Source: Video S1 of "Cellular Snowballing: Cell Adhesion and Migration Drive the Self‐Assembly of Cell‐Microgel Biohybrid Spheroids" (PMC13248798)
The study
The authors mix adherent mammalian cells with microgels, small spheres of gelatin methacryloyl (GelMA), a gelatin-based hydrogel carrying RGD cell-adhesion motifs. They film the cultures and test how microgel size and the shape of the culture vessel affect what happens.

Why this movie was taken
It is the small-microgel condition of a series using small, medium or large microgels on a flat, untreated, non-adhesive dish ("geometrically unconstrained"). NIH/3T3 mouse fibroblasts (about 15 µm across in suspension) are mixed with small microgels (about 28 µm across). Total microgel surface area is kept nearly constant across sizes. Single panel, greyscale transmitted light, no fluorescent marker; cells and microgels are told apart only by size and appearance. 10x objective in a live-imaging microscope; images were acquired every 5 min for 72 h, though the movie may not show every one. The printed clock runs from 00h00m to 71h45m. Scale bar 200 µm.

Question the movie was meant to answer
How do the positions, contacts and arrangement of cells and small microgels change, if at all, over three days on a flat surface?

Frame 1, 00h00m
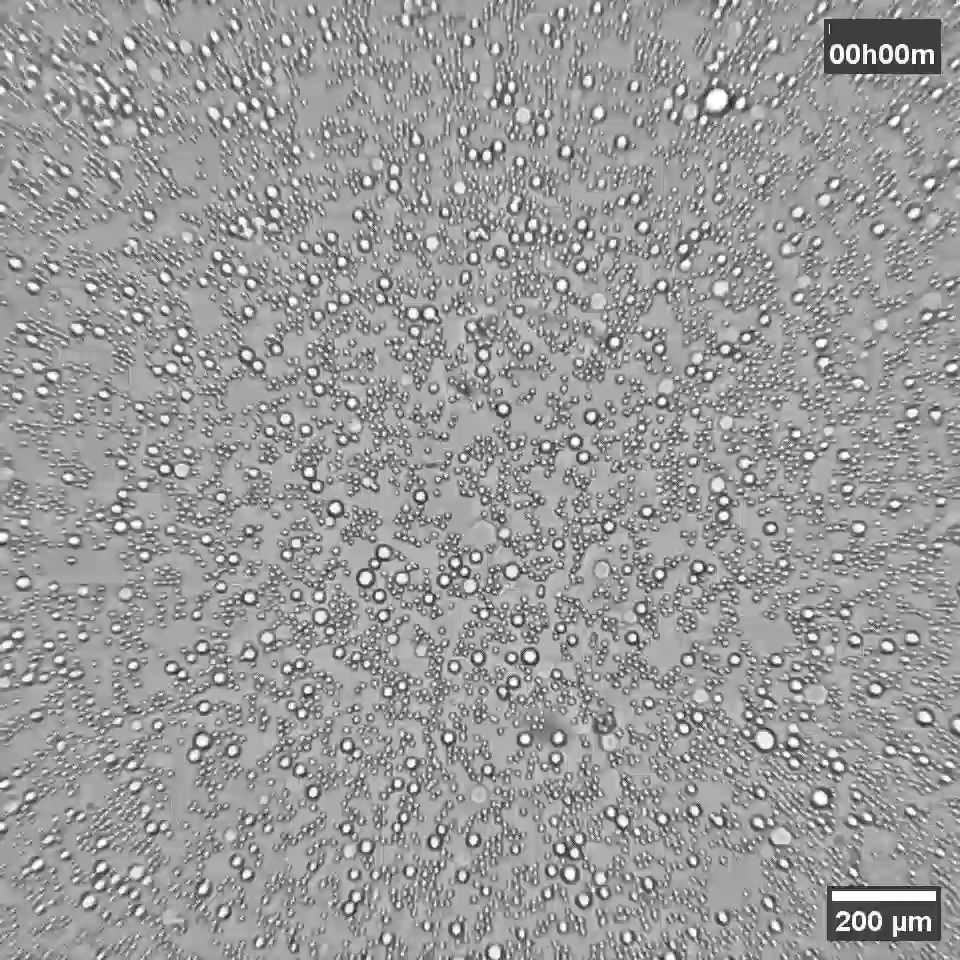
The culture brings together two parts: NIH/3T3 fibroblasts, which need adhesion, and GelMA microgels, the surface here designed to offer it. Fibroblasts normally bind RGD motifs through integrins, link them to actin, spread, and pull with actomyosin; they also hold one another through cadherins. The dish is untreated and meant to be non-adhesive, so the firmest grip should be a microgel or another cell. That barrier is not absolute: in the study's cells-only movie, fibroblasts spread on the dish within about four hours. A microgel about 28 µm across is scarcely twice a cell's diameter, so it is probably as much a movable load as a substrate, and cells touching two beads could bridge them and draw them together. The experiment asks whether such local contacts reorganise the whole mixture without walls to confine it.

At time zero the mixture is still a settled, scattered suspension. The abundant small bodies match suspended fibroblasts in size, and the fewer, larger, bright bodies with dark rims match microgels. Cells remain round, with no clear protrusions or spreading; the stretched outlines toward the periphery look optical rather than like cell polarity. Many cells already lie in loose patches between bare areas, and some touch microgels, but this proximity probably reflects settling and chance. One frame cannot show whether any contact is adhesive.

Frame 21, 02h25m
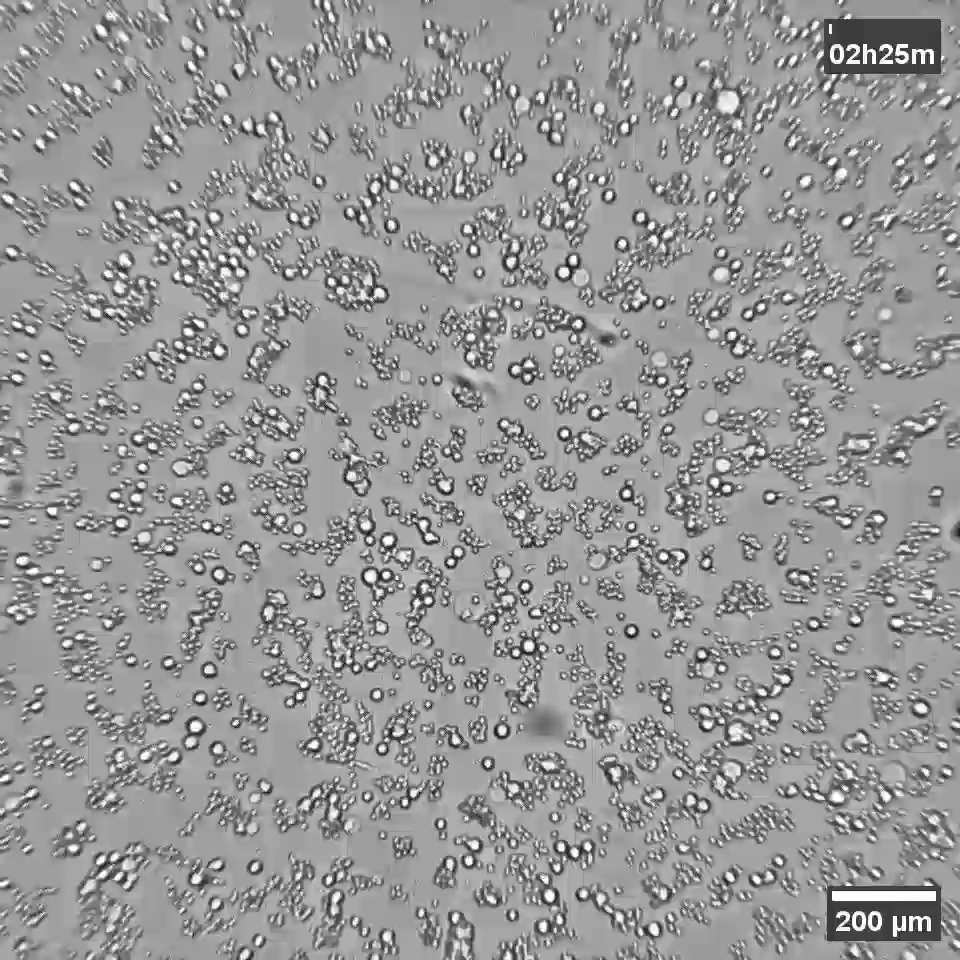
The fibroblasts are turning chance neighbours into small aggregates: over these two and a half hours, the even scatter condenses into many separate islands and short chains, with wider bare gaps between them. The change is slight in the first half hour, clear by about 01h10m, and continues to 02h25m. Many islands mix cells with microgels, but others appear to contain only cells, so cell–cell adhesion probably contributes alongside integrin binding to the gelatin. Mouse fibroblasts on other low-attachment plates aggregate within about six hours, while N-cadherin reduced by trypsin detachment recovers over time (PMC7787963), so early contacts may be weaker than later ones.

Most cells still look round and individually distinct, and some microgels remain alone. This suggests early capture and local gathering rather than strong compaction. Settling or small currents may bring bodies together, but larger microgels filmed without cells in the same study stay in place for three days, so cells probably drive the gathering here. Bridging cells may already be pulling microgels, though their protrusions cannot be resolved here.

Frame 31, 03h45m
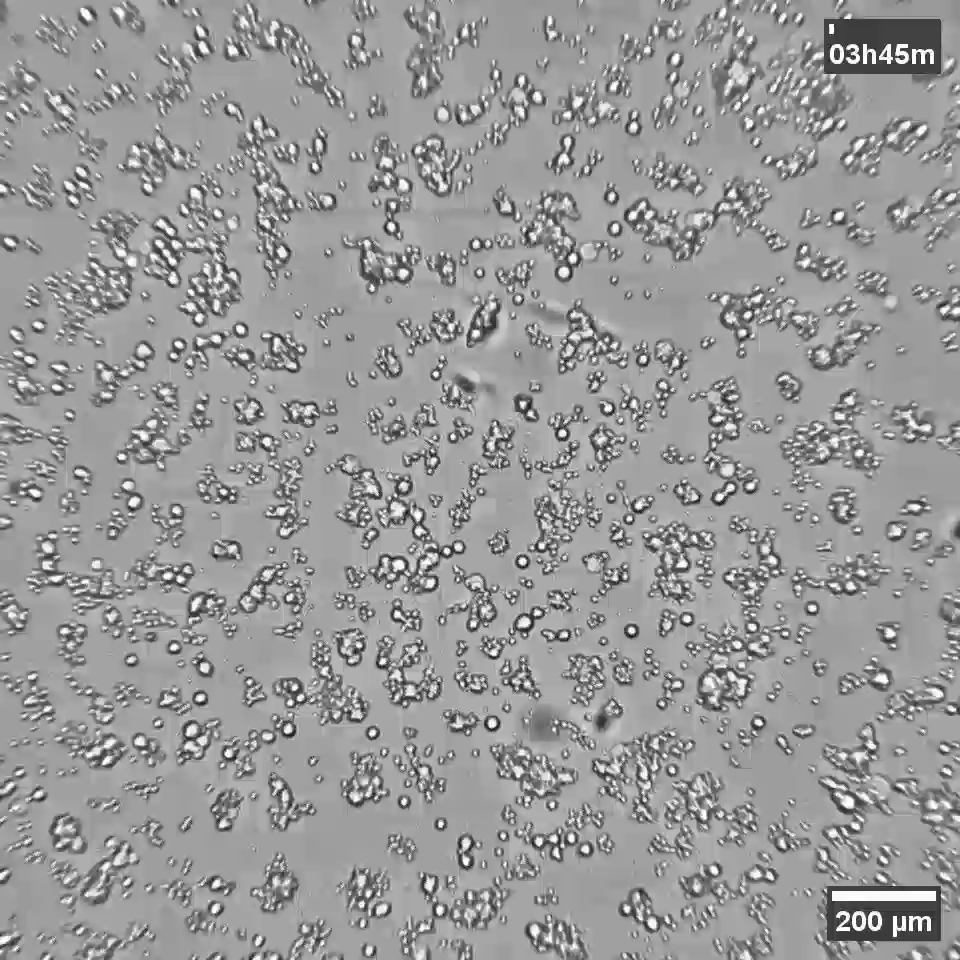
The aggregates are moving from gathering to tightening: neighbouring islands merge into fewer, larger clusters, and several loose patches shrink into compact bodies in which single cells are harder to pick out. Near the centre, three microgels with attached cells close up between 02h25m and 03h45m into one tight knot, and nearby strings of cells and beads shorten in the same way. As material is gathered in, open ground more than 15 µm from any cell or bead grows from about 1% to 5% of the central field.

Drift could bring islands together, but would not readily make a patch contract within itself. That favours actomyosin tension acting through cell–cell and integrin–gelatin contacts, with small beads carried along as load, though no protrusions or forces are resolved. Compaction is uneven: cell-only clumps remain grainy and loose, and a number of microgels still sit alone with round, clean rims, probably because no cells have yet linked them to a cluster.

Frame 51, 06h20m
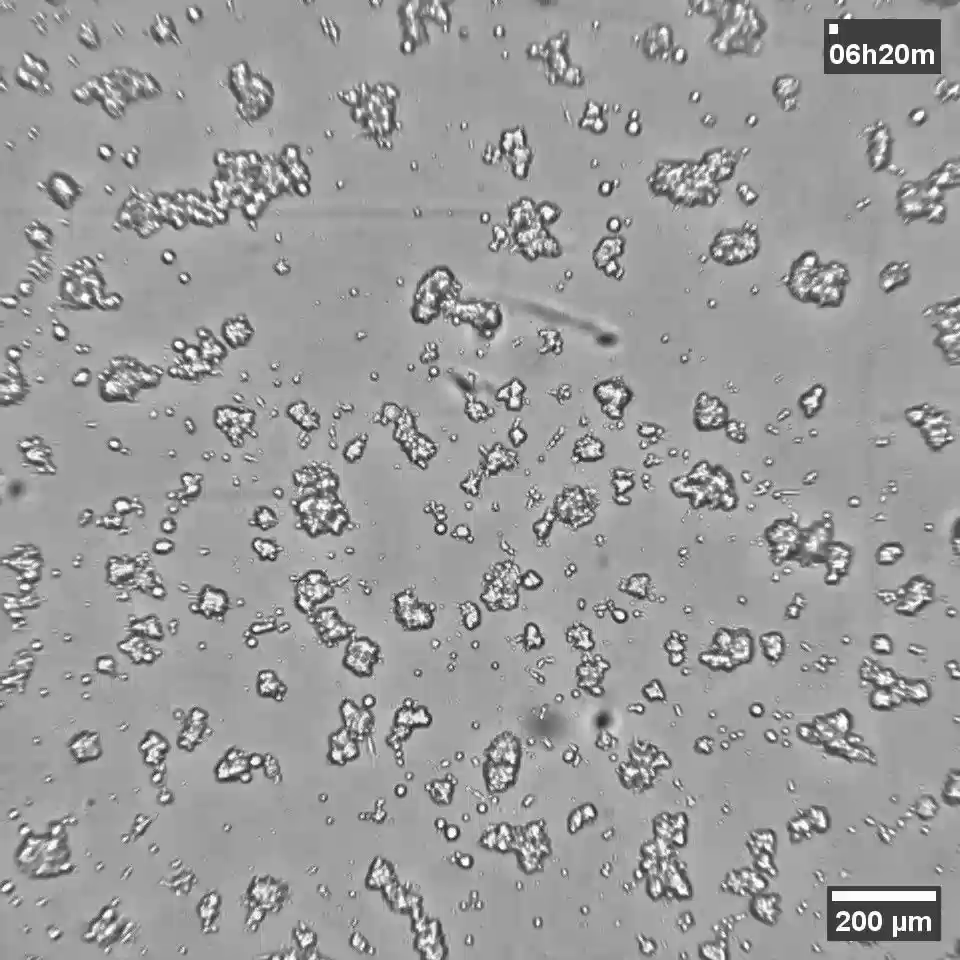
The culture is now coarsening: aggregates capture neighbours and then tighten, so many loose islands have become fewer, denser microtissues separated by broad bare spaces. Gathering is already under way by 04h30m, and from about 05h00m the clusters acquire firmer, more continuous edges. Ground more than 15 µm from any cell or bead rises from about 5% of the central field at 03h45m to about 25% now. In the upper left, islands join into a long band that then narrows. Elsewhere, clusters touch in rows or remain two-lobed, so they adhere faster than they round up.

Cells probably bind RGD on several microgels and each other, then shorten the network through actomyosin. Such small beads can shift and repack under that load. Compact bodies are not what fibroblasts alone produce at this time: in the study's cells-only movie they are spreading into flat, spindly groups, so the microgels, or the denser mixture, probably favour cells gripping one another and the beads over the dish. Few lone microgels remain, while small single bodies, some elongated, lie between clusters; these may be cells or debris.

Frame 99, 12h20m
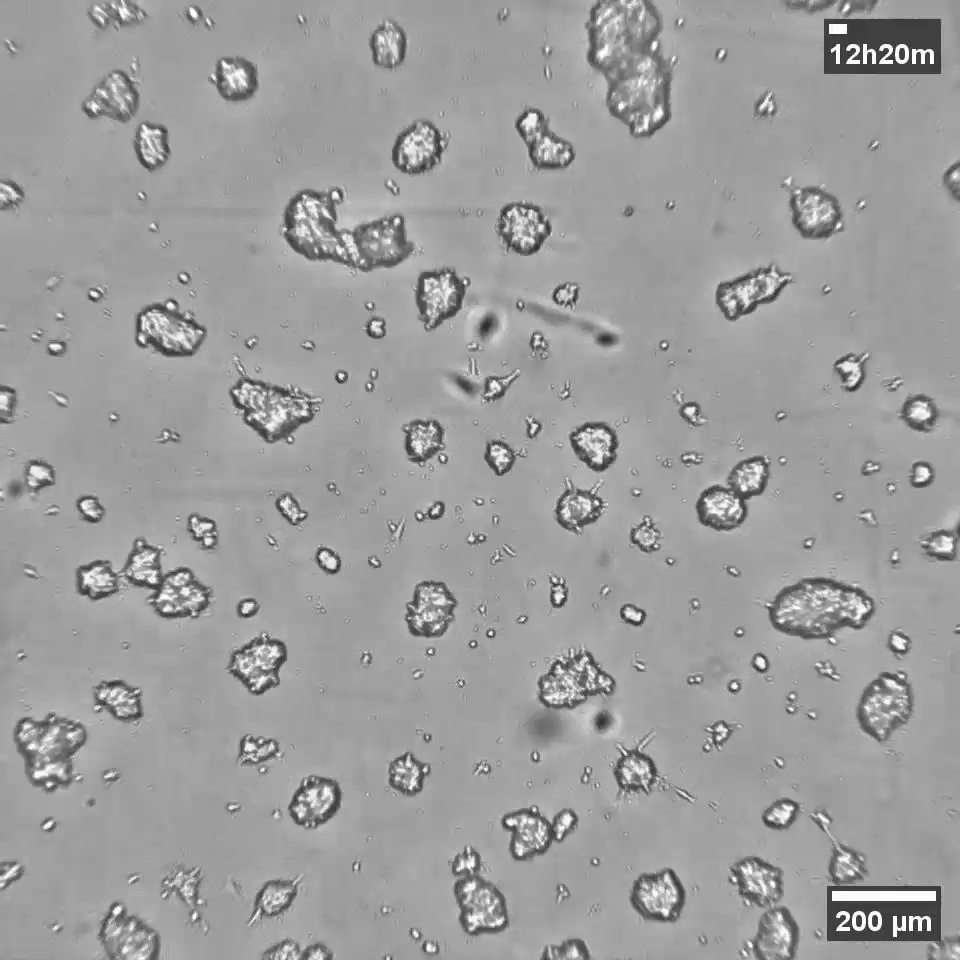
The microtissues now behave like cohesive, slowly flowing bodies: they fuse, then relax toward rounder shapes, so far fewer, larger aggregates remain. The two-lobed aggregate near the centre becomes one compact mass by 07h15m, and the three-lobed one toward the right, after taking in a small spiky neighbour, draws into a smooth oval over several hours. The long upper-left band shortens early, picks up a small neighbour around 09h15m, and curls into a C by 10h20m; at 12h20m it is still two lobes joined by a neck. Smaller bodies round sooner than long ones, as expected if cortical tension and adhesion act like surface tension against a viscous interior, with small microgels repacking inside. Whole aggregates also change place, and a large one enters from outside the field. Neighbours move in unrelated directions, which argues against a shared current.

Thin spikes radiate from several aggregates from about 08h and are clearest from 10h20m. These are probably fibroblasts that have begun to spread and extend protrusions, which could catch neighbours or grip the dish, as cells alone do in the study's cells-only movie; no spike is clearly seen pulling.

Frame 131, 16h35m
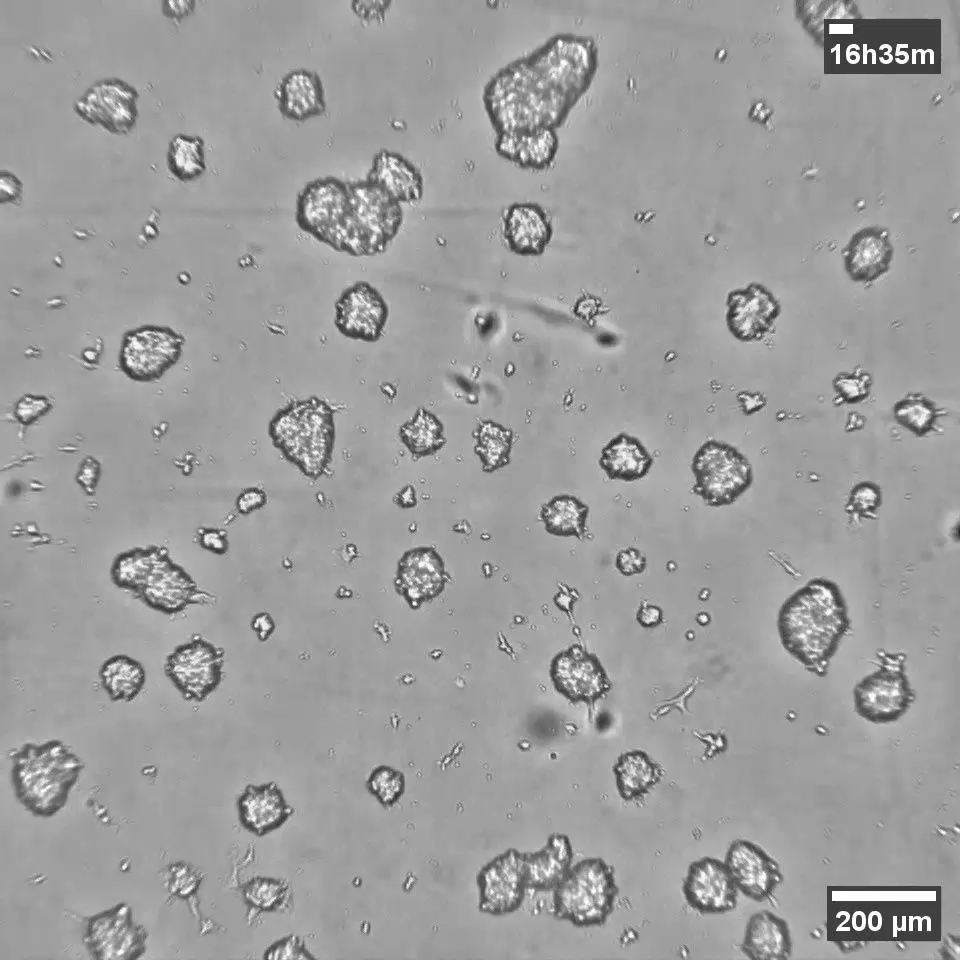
Two routes to larger microtissues now run side by side: aggregates fuse like viscous drops, and protruding cells reel in small neighbours. The upper-left C closes as its neck thickens, becoming bean-shaped by about 15h05m and only shallowly notched by 16h35m, when a neighbour touches it. The smaller touching pair on the right becomes nearly round over the same time. This slower relaxation of bigger bodies fits tension-driven flow, with cells exchanging contacts and small microgels repacking.

Near the centre, spindly cells link into a branched strand by 13h50m that reaches a small aggregate, then shortens and is drawn into it by 16h35m. On the left, a fine process joins one aggregate to its neighbour at 13h05m, and the pair is in contact by 14h10m. This is better evidence of pulling than static spikes, and probably reflects actomyosin contraction along cell bridges. Whole aggregates also travel: the large upper one moves, swings round and meets a smaller one by about 15h30m, with no strand seen between them. A few branched, spread-looking cells lie apart from any aggregate, so the dish offers some grip.

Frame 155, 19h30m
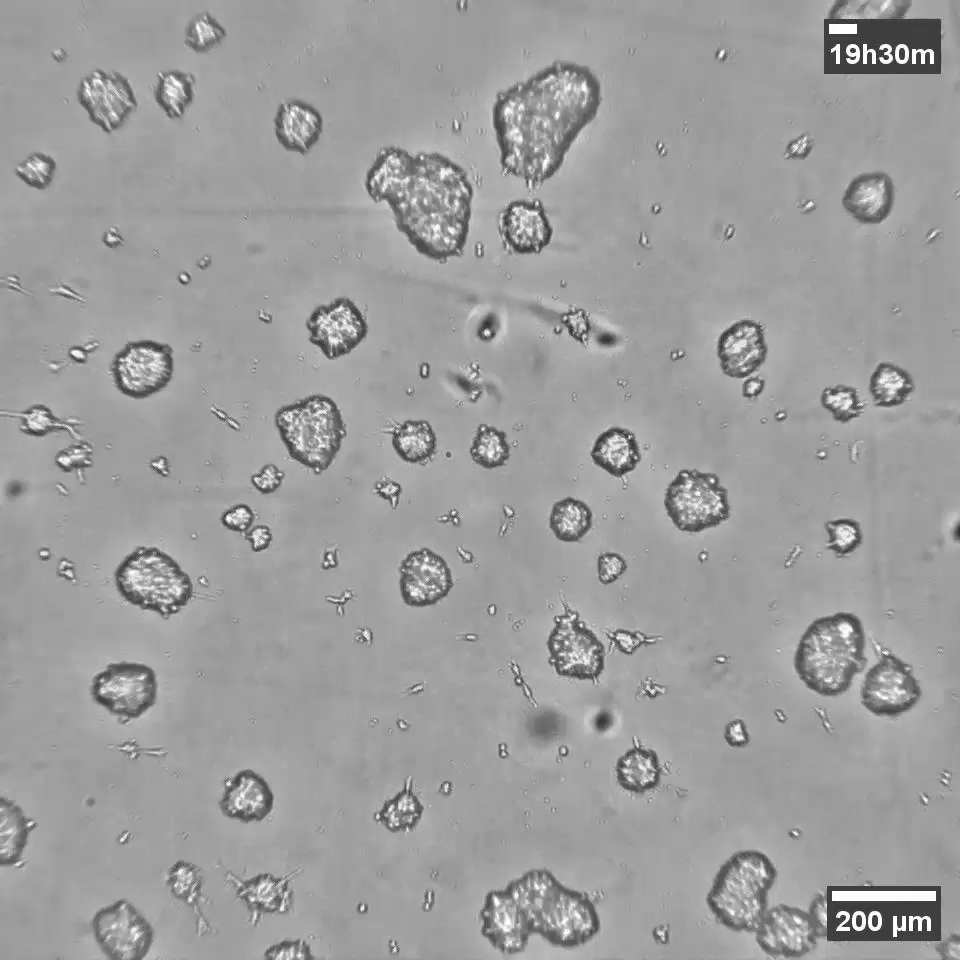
Fusion now follows a clear size-dependent timetable, as expected of viscous tissue driven by adhesion and cortical tension. At lower left, two small aggregates touch by about 17h30m, are two-lobed at 18h00m and form one compact oval by 19h30m. The upper-left bean loses its notch by about 17h30m and swings round as a whole, while its newer partner is still a distinct knob. The large upper aggregate absorbs its small lobe into a tapered end by about 18h35m, but stays elongated. At the bottom, three aggregates have joined into a still-notched arch.

Near the centre, a small spiky cluster tethered to an aggregate by a thin strand is drawn in and joins it by about 18h35m, supporting traction by contractile cells. Spikes on the large upper aggregate now point at a stationary neighbour as the gap narrows, but none clearly spans it yet, so pulling is not shown here. A small cluster at far left extends long processes, again suggesting some grip on the dish.

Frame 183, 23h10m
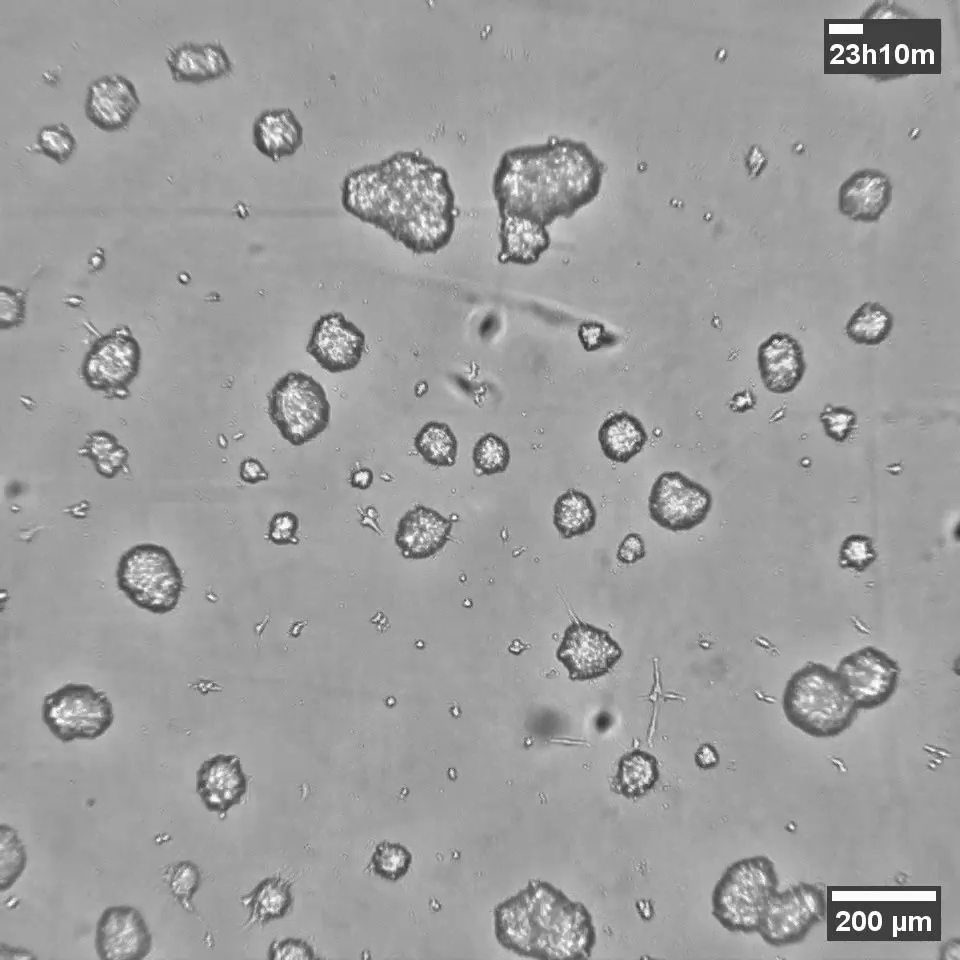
Protruding fibroblasts probably help start fusion here, and tissue tension then completes it. The large upper aggregate moves toward its nearly stationary neighbour, and by about 20h15m fine strands span the gap. Contact follows at about 20h45m, and the neck broadens through 23h10m as the large body shortens, though the two lobes remain distinct. Cell bridges therefore form before contact, so traction is likely, though no force is measured. The small partner extends a long process away from the joint by 21h20m, no longer seen at 23h10m, consistent with probing and retraction.

The upper-left aggregate absorbs its knob, leaving only a taper, and the bottom arch fills its notch to become one mass, as expected of viscous relaxation with microgels repacking inside. The right-hand pair joins and pivots but keeps a deep cleft. Near the centre, a spindly cluster merges into its neighbour by about 21h20m. A cross-shaped group of cells spreads on the dish close by, so it must have some grip there, and by 23h00m one long arm reaches almost to the aggregate below it.

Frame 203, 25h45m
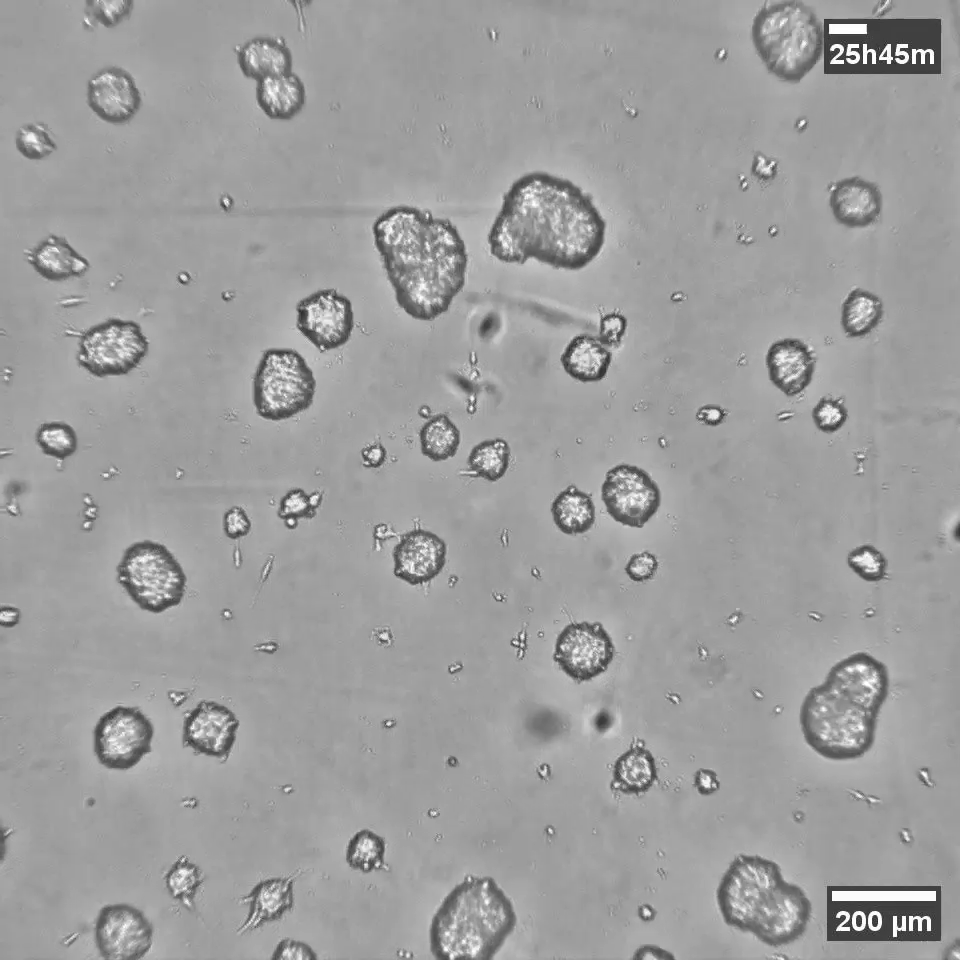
Fusion is now mostly at the finishing stage, with tissue tension closing the joints made earlier. The large upper aggregate draws its small lobe in, so a hanging knob becomes the blunt hook of a bean-shaped body by 25h20m. The right-hand pair fills its deep cleft to a shallow waist, and the lower-right pair does the same, consistent with cells and microgels repacking across a widening neck. At the top, two smaller aggregates meet by about 24h25m but still form a snowman.

Near the centre, the cross-shaped cells thin to one strand joined to the aggregate below them; by about 25h00m the strand is gone and extra cells sit on that edge of the aggregate, so it was probably pulled in.

Whole aggregates also travel: one central body moves roughly 150 µm to reach a small spiky cluster, whose short spikes face it only at the end, so something other than a long bridge moved it, perhaps crawling or rolling by its own surface cells. Proximity alone is not enough, as two left-central neighbours nearly touch around 24h05m yet stay separate. The upper-left aggregate turns and looks longer, perhaps showing a different side.

